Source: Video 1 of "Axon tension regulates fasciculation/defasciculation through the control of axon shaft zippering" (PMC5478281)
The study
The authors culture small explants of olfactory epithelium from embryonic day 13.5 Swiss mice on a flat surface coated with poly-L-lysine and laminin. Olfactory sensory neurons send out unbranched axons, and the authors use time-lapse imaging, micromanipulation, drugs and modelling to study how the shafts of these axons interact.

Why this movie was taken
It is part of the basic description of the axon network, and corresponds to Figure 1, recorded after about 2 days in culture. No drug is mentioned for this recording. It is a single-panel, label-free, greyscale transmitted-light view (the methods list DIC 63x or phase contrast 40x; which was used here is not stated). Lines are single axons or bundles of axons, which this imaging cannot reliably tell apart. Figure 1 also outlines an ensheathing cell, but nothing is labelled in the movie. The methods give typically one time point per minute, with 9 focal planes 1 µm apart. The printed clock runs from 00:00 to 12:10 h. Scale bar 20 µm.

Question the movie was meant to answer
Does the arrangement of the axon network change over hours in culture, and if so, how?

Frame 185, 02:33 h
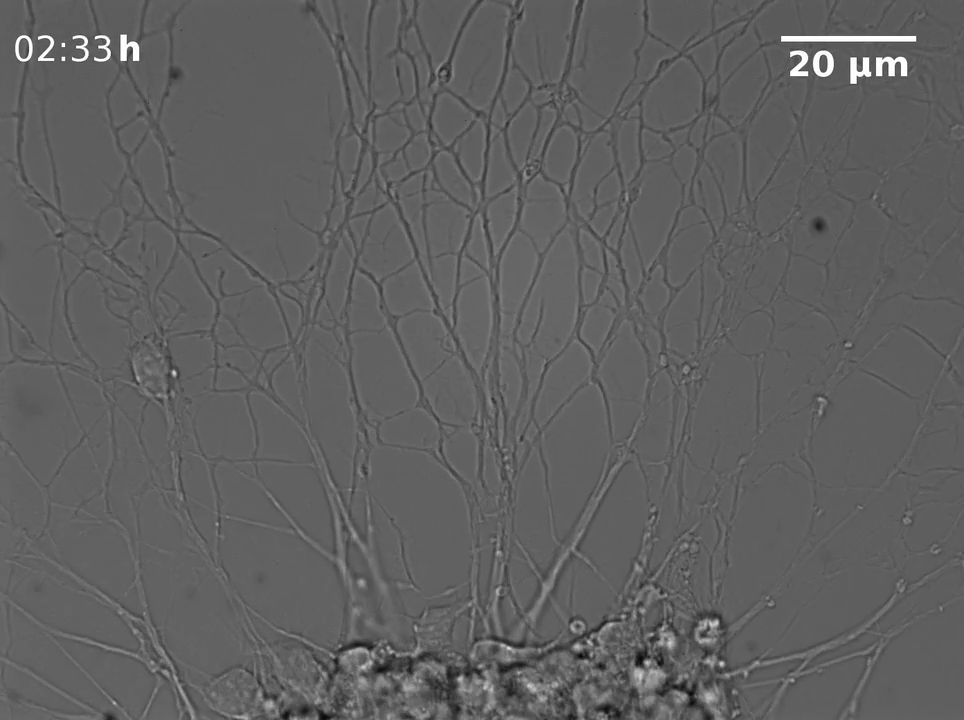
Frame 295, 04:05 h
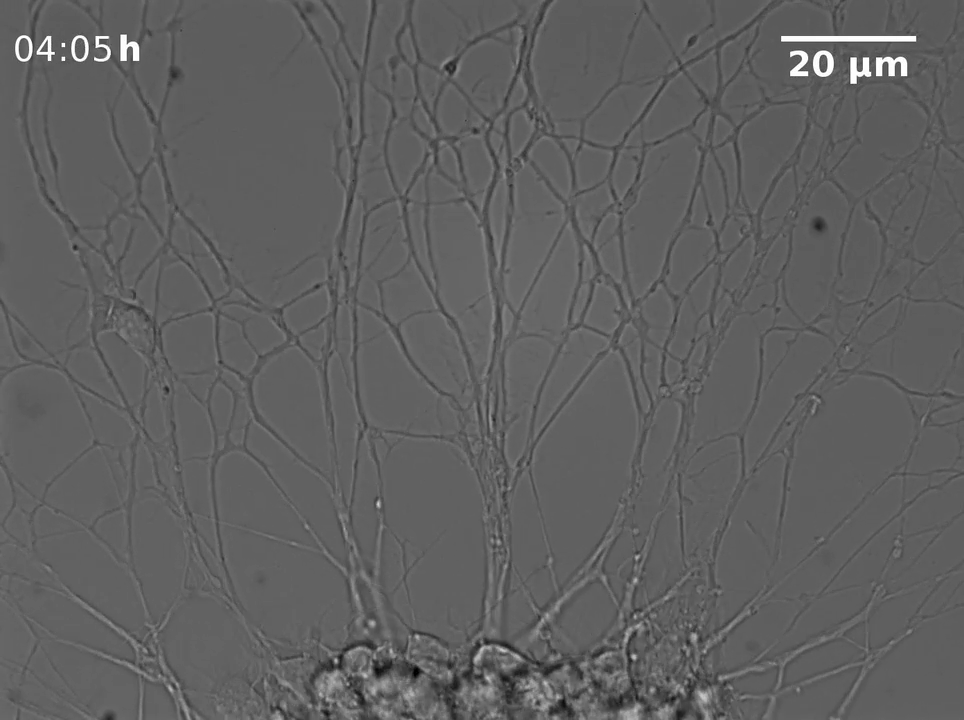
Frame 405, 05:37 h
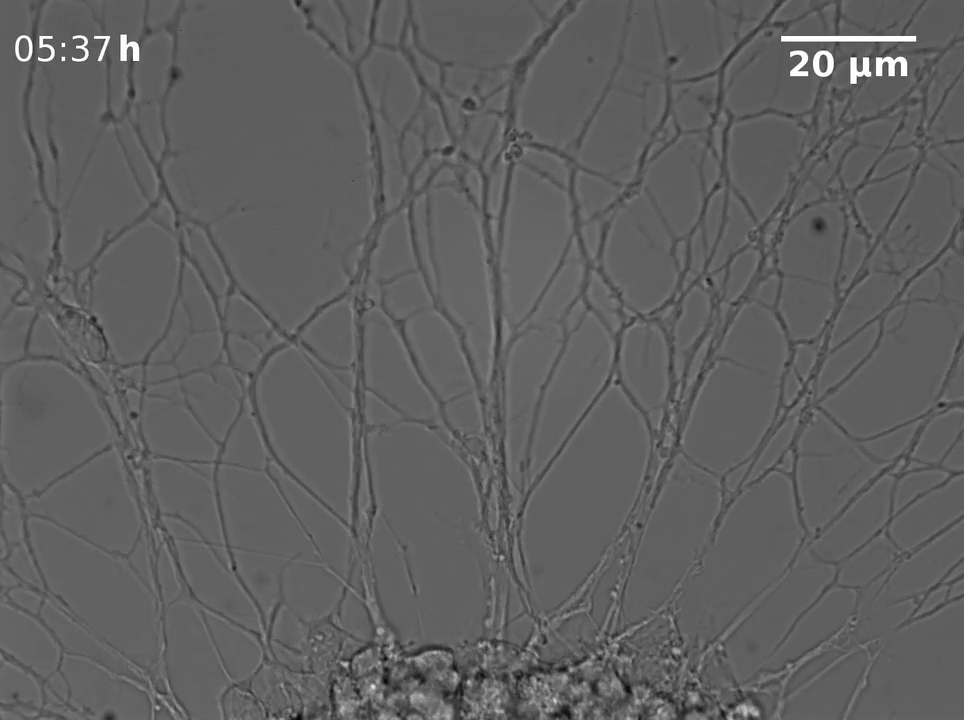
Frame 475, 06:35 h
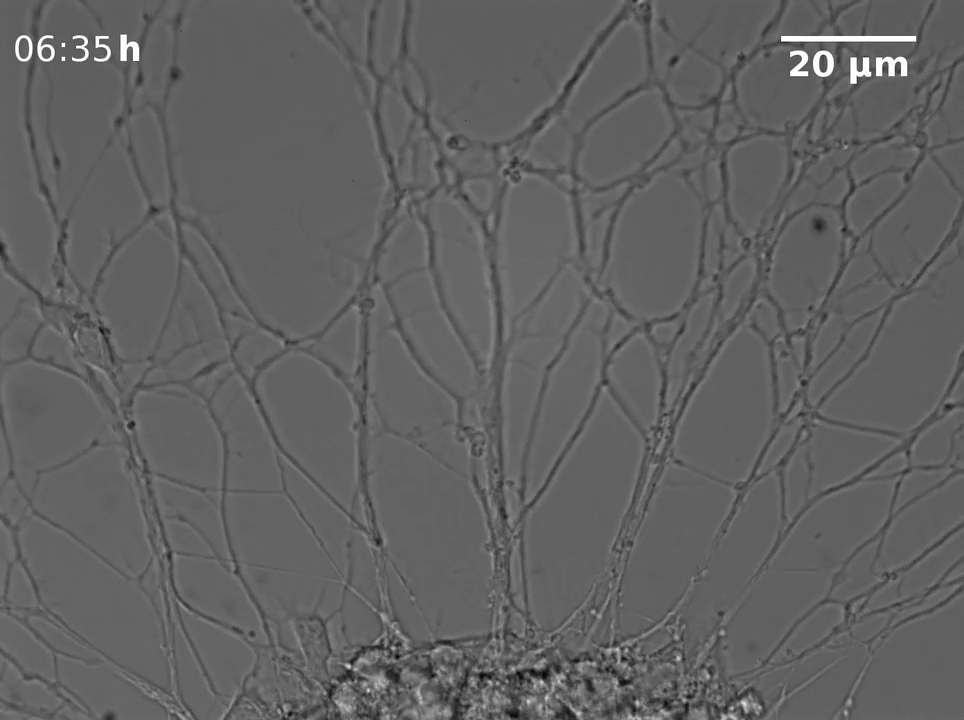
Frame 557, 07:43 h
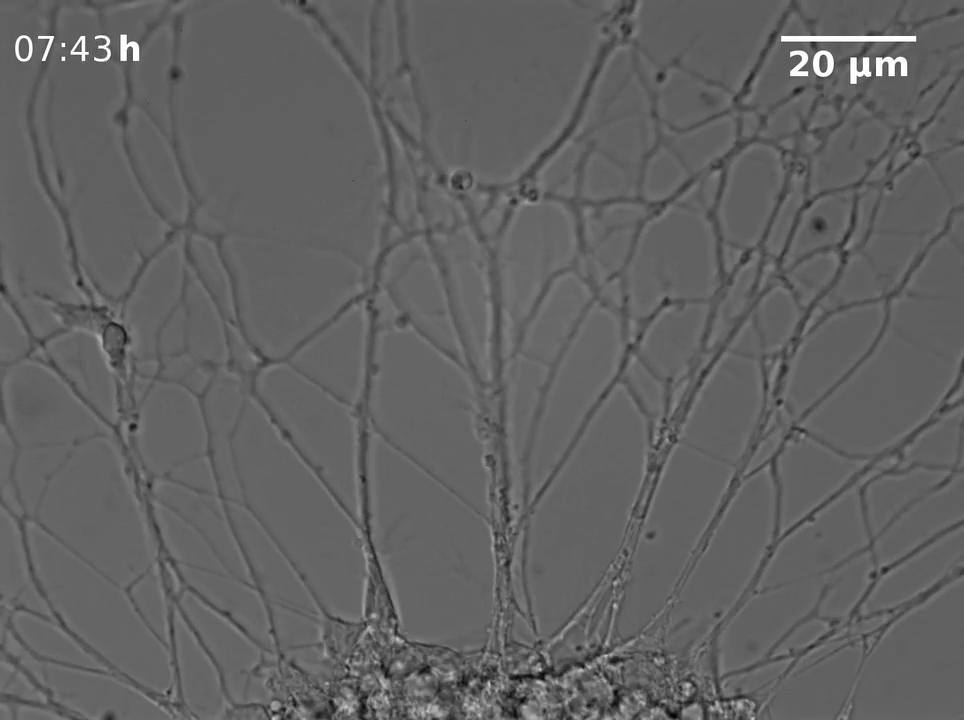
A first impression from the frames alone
A cohort of distal shafts may be lost by collective retraction rather than by zippering alone. Seen: many near-parallel shafts cross this region at 02:33. By 06:35–07:43 the space is almost empty and bordered by a band and thick oblique shafts, and the band with its bodies then moves inward. Inference: zippering predicts that shafts join a neighbour, but retracting tips stuck to the mesh would also clear the region and drag a band and bulb-like bodies toward the explant. No individual tips are resolved, so the share of coarsening due to each process is open. It matters because line length falls most in this region, and that fall is easily credited to zippering.

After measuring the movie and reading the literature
Axon mesh clears by merging, perhaps some retraction
As a mesh of nerve fibres opens into an empty space, two of the three main fibres in its centre visibly merge side by side, while the third seems to end in the field and collapse sideways, so merging explains part of the clearing and how much comes from fibres pulling back stays unmeasured.

What could not be tested comes first. The axons are unlabelled, the space is open at the top of the field so tips beyond it are hidden, and the measure of whether border bundles gained the lost material did not show that they did. The share of clearing due to retraction therefore stays unmeasured.

The clearing itself is real. Between 02:33 and 07:43 lines crossing the mesh fall from about ten to four near the top and from seventeen to five lower down. The stage is steady, though focus changes.

I followed the three main shafts that cross the centre at the start. Two of three run together side by side, as zippering predicts, and a further pair on the right also converges. Detected lines broaden as total length halves, but focus change could help produce that.

The third shaft, which carries the dark bulb, behaves differently. At first it leaves the top of the field. At frames 205-229 its end is forked and lies inside the field, tied to the neighbouring bundle by thin threads. It then reaches outward again, and by frame 273 arches onto the bundle. Between frames 321 and 345 it separates from a short hooked stalk on the bulb. This may be a growth cone or axon end withdrawing, or a junction with side processes; the images do not decide. Its return outward argues against steady retraction. One thin bridge also appears to part near frame 433, after which a shaft kinks.

No cohort of free ends is seen moving inward. The sphere cluster moved only about 1 um before frame 451, when much of the space had opened; most of its inward travel is later. Late inward displacement is larger far from the explant, but one segment moves the other way, so bundle shortening is only suggested.

Contrast measures go against a simple merging account or are undecided. Contrast per row fell by more than half in one strip, the merged bundle was usually no darker than its two parents together, and a larger region stayed flat while the whole field doubled. Contrast does not count axons.

The source paper shows this recording, attributes coarsening to zippering and places retraction and collapse later, with growth cones losing grip near the end of the middle stage. I found no split between the two in the passages read. My judgement is that zippering is the larger part, collective retraction is unlikely, and withdrawal of some ends is possible. Sparse labelling with a wider field would decide.

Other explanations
1. Zippering plus retraction or sliding of some axon ends along neighbours: about 35%. For: the third shaft's end in the field at frames 205-229 and its separation from the bulb stalk at 321-345; one bridge parting; contrast loss; a thin bridge descends about 0.24 um/min, but a zipper vertex or a tip could both do so, and this is slightly below the 0.3-2 um/min guide lines in Figure 10. Against: that same end moved outward again at 233-261, so it is not steady retraction; the fork could be a junction with side processes.
2. Collective retraction of a cohort: about 10%. For: inward band and bulb movement; source names retraction at 3-5 d. Against: no cohort of inward-moving ends (0 seen besides the one doubtful end); 2 of 3 shafts merge; cluster moved only about 1 um before frame 451, when much of the region had opened.
3. Contraction of the explant or shortening of bundles: late contributor at most. After frame 557, outer features (y 180-270) move inward 46-48 px, y 510-570 20-29 px, y 600-630 about 5 px, but y 390-420 goes outward. Detected edge moves 638 to 646 px over frames 361-841.
4. Focus or stage artefact: excluded as the cause of the clearing, not of the width and contrast changes.

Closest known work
Nearest, opened: PMC5478281 (source), same movie; zippering-driven coarsening, retraction as a later stage. What is left is only the unmeasured share of retraction during coarsening. PMC4699001 (opened): same culture, zippering 0.2-1 um/min drives bundling; no retraction. PMC8843091 (passages opened): retrograde shaft zippering of labelled C. elegans neurites; no mesh clearing. PMC3705140 (abstract only): growth cone collapse leading to retraction or halt in single NG108-15 cells.

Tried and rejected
My first draft said all three shafts merge and that the bulb cannot be at an end; closer frames contradict both and they are withdrawn. Contrast as axon number: versions disagree. Full-field ridge length follows focus. Flow along the central bundle: noisy (correlation 0.58-0.93), opposite signs. Track at (640,195) weak (0.64 at worst); second cluster track stopped at once. First ridge script failed; first x-t plot gave no picture.

